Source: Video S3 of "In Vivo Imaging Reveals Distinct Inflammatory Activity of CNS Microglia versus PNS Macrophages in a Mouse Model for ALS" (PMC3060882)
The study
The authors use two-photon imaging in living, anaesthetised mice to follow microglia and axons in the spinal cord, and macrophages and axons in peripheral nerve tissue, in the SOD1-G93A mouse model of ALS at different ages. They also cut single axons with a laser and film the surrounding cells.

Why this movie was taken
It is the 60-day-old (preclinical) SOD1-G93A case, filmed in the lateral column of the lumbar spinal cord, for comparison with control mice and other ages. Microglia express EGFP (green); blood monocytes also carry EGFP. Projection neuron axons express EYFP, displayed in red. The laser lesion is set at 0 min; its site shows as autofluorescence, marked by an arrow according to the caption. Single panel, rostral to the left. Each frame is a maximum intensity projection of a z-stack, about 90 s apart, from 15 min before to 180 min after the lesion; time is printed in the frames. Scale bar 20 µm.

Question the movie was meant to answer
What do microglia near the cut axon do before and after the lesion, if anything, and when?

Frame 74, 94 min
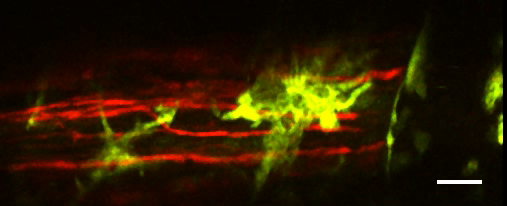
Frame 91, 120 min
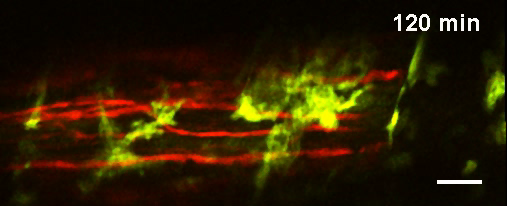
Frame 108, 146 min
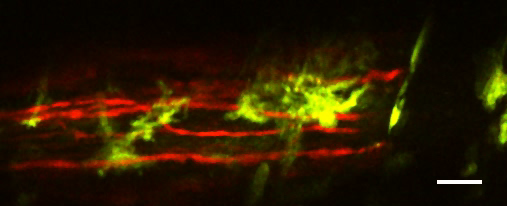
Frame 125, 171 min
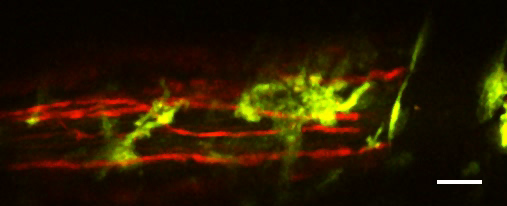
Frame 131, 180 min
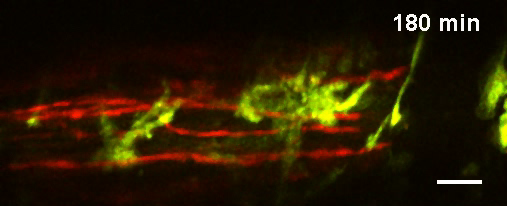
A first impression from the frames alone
Late puncta with mixed signal build up where the cut axon lay. Frames: orange-yellow spots emerge from about 129-136 min, become larger and brighter by 162-171 min, and cluster near the cut axon even though overall EGFP there is lower than before, so plain EGFP saturation is less likely. Inference: they may be engulfed EYFP-bearing axonal debris, or fragments of the autofluorescent laser scar taken up and concentrated, since the ring itself appeared in both channels. Either would be the best hint of uptake in the movie.

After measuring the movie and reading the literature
Late orange spots on the cut axon's line
In one film, orange spots seen two to three hours after a laser cut lie on the old line of the cut axon and on the laser scar; three of the four gain some red signal late, but whether cells have swallowed axon fragments there or merely touch them cannot be told.

The decisive tests cannot be run: this is a compressed maximum projection, so spectra and depth are lost. One test also went against my first reading, that the spots merely show through as covering green fades.

The spots are real. EGFP alone gives red at 0.72-0.78 of green; 4 of 4 late spots exceed this, 3 of 4 without saturation. Three lie on the line of the cut axon and one on the bottom of the autofluorescent ring left by the laser. Two of four already had mixed colour before the stated onset, at about 74-85 and 110-115 min.

Build-up is partly right. After EGFP bleed-through is subtracted, the three axon-line spots gain 13-24 grey levels between frames 80-93 and 118-131, above the 95th percentile of the off-axon mesh (10.8); the scar spot does not (-3.5). Green dimming explains none of this hue change at two axon sites and half at the third. The axon line as a whole shifts both ways, and one of the three had been as red at frame 65, so redistribution along the axon end is as plausible as accumulation. That mechanism is untested.

Uptake is therefore open for axon material and poorly supported for the scar. As a positive control, the published engulfment in S4 is picked up by the same measurement: a very red body gains a green shell and vanishes. None of the four S3 spots does so; two show a shell slightly brighter than the core in some frames, and the spots may be too small for the test. Yet the red exceeds what two separate planes would give, so axon or scar and microglia lie within about one resolution volume: contact, wrapping or uptake.

Position evidence is suggestive only. Late hue follows the old axon-and-scar map (rho 0.52, best with a small shift), but the overlap fraction discriminates poorly.

In the other movies the scar's orange hue is diluted by arriving microglia in 3 of 3 measured and persists in 2 of 3. None of the five runs past 120 min, so the late phase cannot be repeated.

The paper reports engulfments in S3 and axon-bulb phagocytosis in S4, with stills at 3 and 60 min. Autofluorescence is a known trap in such measurements. What remains new is at most the late timing, in one animal; both leading explanations are already known. I put residual axon and scar signal at about 60% and axon uptake at about 25%.

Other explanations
(1) Microglia taking up EYFP axon fragments: about 25%. For: red rise at 3 of 4 sites, same-volume mixing, and S4 shows this event. Against: 0 of 4 leaves its place or shows an S4-like shell; the S3 shell is not brighter than the core at s312 (0 of 8 sampled frames) and only weakly at s319 (4 of 8, excess 6-9 grey levels) and s289 (6 of 8, excess 2-11). Spots are only a few pixels wide, so a thin shell could be missed.
(2) Scar material taken up and concentrated: about 5%. Against: the single scar site does not gain corrected red (38 to 34) and stays within about 3 px from frame 85 on. For: its hue is mixed, and S4 loses its orange scar hue.
(3) EGFP brightening or display saturation as whole cause: about 5%. For: s312 green rises to 235. Against: 3 of 4 unsaturated.
(4) Microglial lipofuscin: about 5%. Possible in white matter; not spectrally excluded; location argues against.
Bleaching or drift: the stub reference is stable at E 47-58, and local drift of about 1 px does not change the result.

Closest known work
Nearest: PMC3060882 (source, opened): uptake of an EYFP axon bulb in S4, engulfments in S3, autofluorescent scars. Left as new: only the late timing (2-3 h) of mixed-hue spots in one movie, of unknown nature. PMC4553390 (opened): zebrafish microglia ingest laser-killed neuron debris in 20-30 min with separable labels. PMC3428282 (opened by search terms): same mice and lesion, images to 60 min. PMC10624656 (opened by search terms): lipofuscin-like autofluorescence confounds microglial engulfment measures; fixed tissue. PMC7677840 (opened by search terms): laser-cut cortical axons; the only search-term hit was in the references. PMC7963485: seen in search only.

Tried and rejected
My first reading, that spots appear mainly because covering EGFP dims: failed for s312 and s319 and only half holds for s289 from frames 80-93. Whole-region R/G distribution: flat over time (median 0.89-0.92), too coarse. First puncta counter: box cut the axon line; 0-4 red-rich spots per frame, no clear trend. Separate-plane projection: insufficient. Fixed drift or bleaching: rejected. Sites were chosen after seeing the data, and E carries 8-bit display and chroma-compression limits. Not runnable: spectral unmixing, z-position, lysosome label, a lesion without labelled axons.

